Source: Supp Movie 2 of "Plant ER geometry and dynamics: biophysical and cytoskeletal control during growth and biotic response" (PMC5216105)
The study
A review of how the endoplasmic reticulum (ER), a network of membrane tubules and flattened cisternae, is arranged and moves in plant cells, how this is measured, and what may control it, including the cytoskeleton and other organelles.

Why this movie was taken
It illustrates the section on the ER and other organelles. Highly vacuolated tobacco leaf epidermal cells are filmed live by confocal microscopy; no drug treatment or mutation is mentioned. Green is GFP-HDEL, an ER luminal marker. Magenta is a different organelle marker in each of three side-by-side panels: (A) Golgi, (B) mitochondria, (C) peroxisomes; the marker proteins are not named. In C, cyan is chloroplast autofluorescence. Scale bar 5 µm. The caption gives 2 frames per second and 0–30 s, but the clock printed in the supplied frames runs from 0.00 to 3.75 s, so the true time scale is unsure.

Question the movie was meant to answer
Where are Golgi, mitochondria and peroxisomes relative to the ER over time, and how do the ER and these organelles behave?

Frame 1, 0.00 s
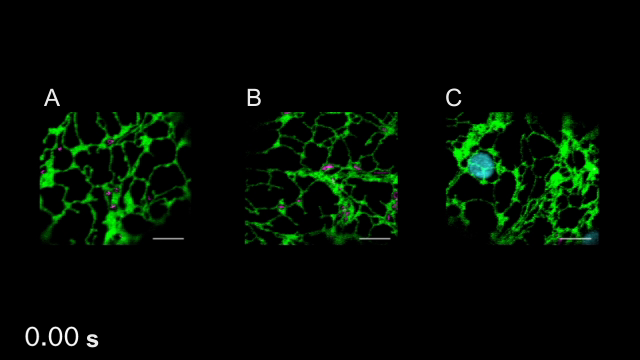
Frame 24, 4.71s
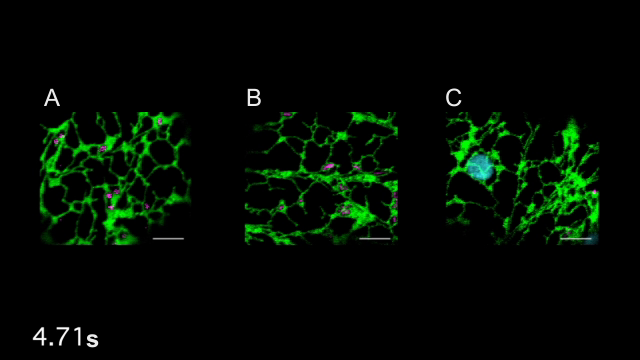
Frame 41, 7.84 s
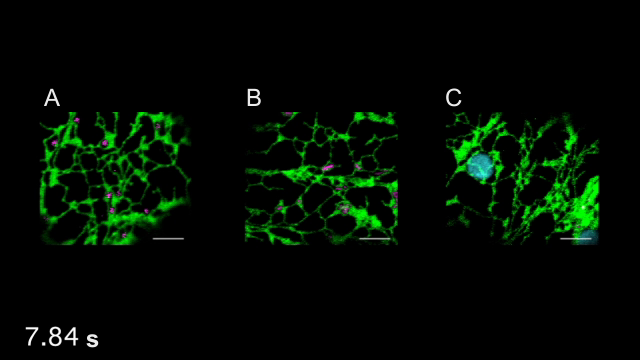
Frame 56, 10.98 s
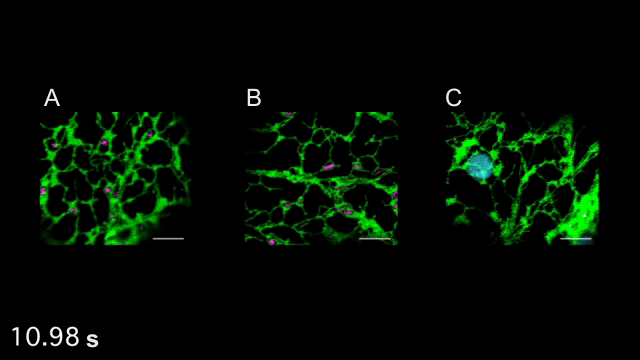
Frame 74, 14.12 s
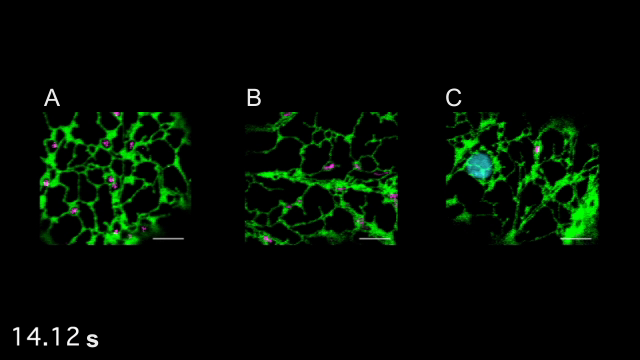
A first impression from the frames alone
Two mitochondria hold their places while the ER strand beside them thickens, splits and re-bundles. The same two bodies keep almost the same positions at the start and end of the 30 s, within about 0.5 µm by eye, although the strand is rebuilt several times and at least one other mitochondrion travels about 10 µm along it. A link to mobile ER alone would not hold them still. They may be anchored to the plasma membrane, to stable cortical actin or to a fixed ER contact site. This would be a selective parking state within one population of mitochondria.

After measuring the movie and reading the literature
Two mitochondria stay put beside moving ER
In one living tobacco leaf cell, two mitochondria stayed within 0.7 micrometres of their place for 30 seconds while the membrane network beside them was rebuilt, but neighbours in the same cell parked and then moved on, which fits the stop-and-go behaviour already known in plants.

Plant mitochondria are carried by myosin along actin, and they also stop. The first reader saw two mitochondria stay beside a thick ER strand that was being rebuilt, and proposed a selective parking state with its own anchor. No anchor was tested: no actin, microtubule or contact-site marker was filmed, and no drug or trap was used.

The observation holds for 2 of 2 named mitochondria, in one cell. The file is one 30 s recording, looped; it has 61 distinct images at 0.5 s. The left mitochondrion has an RMS excursion of 0.155 µm and keeps its angle within 4°; the right has 0.185 µm, with a brief maximum of 0.70 µm. The ER strand does change: its mean width varies between 1.3 and 2.0 µm. Around the left body the ER pattern at the end no longer resembles the start (correlation -0.09); around the right one it partly does (0.42).

The pair is not special. Of 11 tracks in this panel, 4 stay still throughout, 4 are intermediate, 1 moves throughout, and 2 go from still to moving. One of these parks for 10 s, hops about 1 µm, parks for another 10 s, then leaves and joins a parked neighbour, while the ER node where it sat stays behind. The other rests about 7 s and then travels 6 µm. A further, shorter track runs 9 µm at about 1.7 µm/s and halts twice. So parking can end within seconds in this cell, although these two bodies were not seen to leave.

Does static ER hold them? By eye, thin tubules stay attached to both, so an ER tie is not excluded by the moving strand. The numbers do not prove one. ER survival and persistence near them look high only when mitochondrial pixels, where green may leak, are included. Without those pixels both fall within the ordinary range.

The best explanation is ordinary pausing. The source review states that mitochondria pause where ER meets cortical microtubules and then resume; it uses this movie only for close positioning, and Fig. 4B is a still. The nearest opened study splits mitochondrial motion in Nicotiana benthamiana epidermis into runs and wiggling pauses. Optical tweezers in tobacco showed that 78% of trapped mitochondria drag ER.

What is left is which tie, if any, holds each mitochondrion, and for how long. Thirty seconds in one cell cannot separate a long pause from a lasting anchor. I rate this real, already known and of low interest.

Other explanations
1. Selective parking with a dedicated anchor (plasma membrane, stable actin or fixed ER contact). About 8%. For: M1 keeps place and angle while nearby ER is replaced; 4 of 11 tracks never move. Against: 2 of 11 leave a parked state within 30 s, mobilities are graded, 30 s in one cell. Not tested directly.
2. No tether: a mitochondrion off the motor track in crowded cortical cytoplasm. About 14%. For: both lie just off the strand, MSD creeps up, surrounding ER is not unusually stable. Against: steady angle of M1 beside a rebuilding strand. Not separable here from pausing at a site.
3. Artefact (looped frames, bleed, display). About 3%. Duplicates removed; other magenta bodies move in the same images.

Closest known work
Nearest opened: PMC13680970 (passages). Mitochondria in Nicotiana benthamiana leaf epidermis are tracked as runs and wiggling 'pauses'; artificial tethering to cortical microtubules lengthens pauses by over 50%. Same behaviours and tissue; natural anchors not identified in the passages read. Left as new here: only the detail that M1 holds while adjacent ER is rewired, in one cell.
PMC5216105 (source): cites Hamada et al. 2012 for mitochondria pausing at microtubule-ER sites; the Hamada paper was not found by search and not read.
PMC7125145 (passages): 78% of trapped mitochondria drag ER in latrunculin-treated tobacco epidermis; the passages read do not compare parked with travelling ones.
PMC7935954 (passages): directional versus wiggling motion in Arabidopsis mesophyll, mostly near chloroplasts.
PMC4585081 (passages): mitochondria nestled in ER polygons, moving in correlation with ER; differs from M1, which does not follow the ER.
PMC13012880 (passages): mentions immobile mitochondria by leaf cell type.
PMC5100027, PMC9513094 (search results only, a check, not opened).

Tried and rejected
Drift: ER registration steps have RMS 0.115 px; their sum (-1.35, 1.8 px, about 0.2-0.3 µm) mixes drift with ER remodelling and is as large as M1's net shift, so tracks were not corrected. Static ER node under each mitochondrion: 1.7 and 1.9 µm² at first, ordinary after excluding mitochondrial pixels. Loss of ER contact at M1: ring coverage falls to 0.02 at a high threshold but stays at least 0.35 and 0.76 at lower ones, so not claimed. Two discrete mobility classes: not seen; 11 tracks are too few for a test. My earlier 11 µm for the runner included frames where it is merged with the edge cluster; the resolved run is 9.3 µm. The lower middle track near the strand was not counted as a switcher because the runner reaches it.

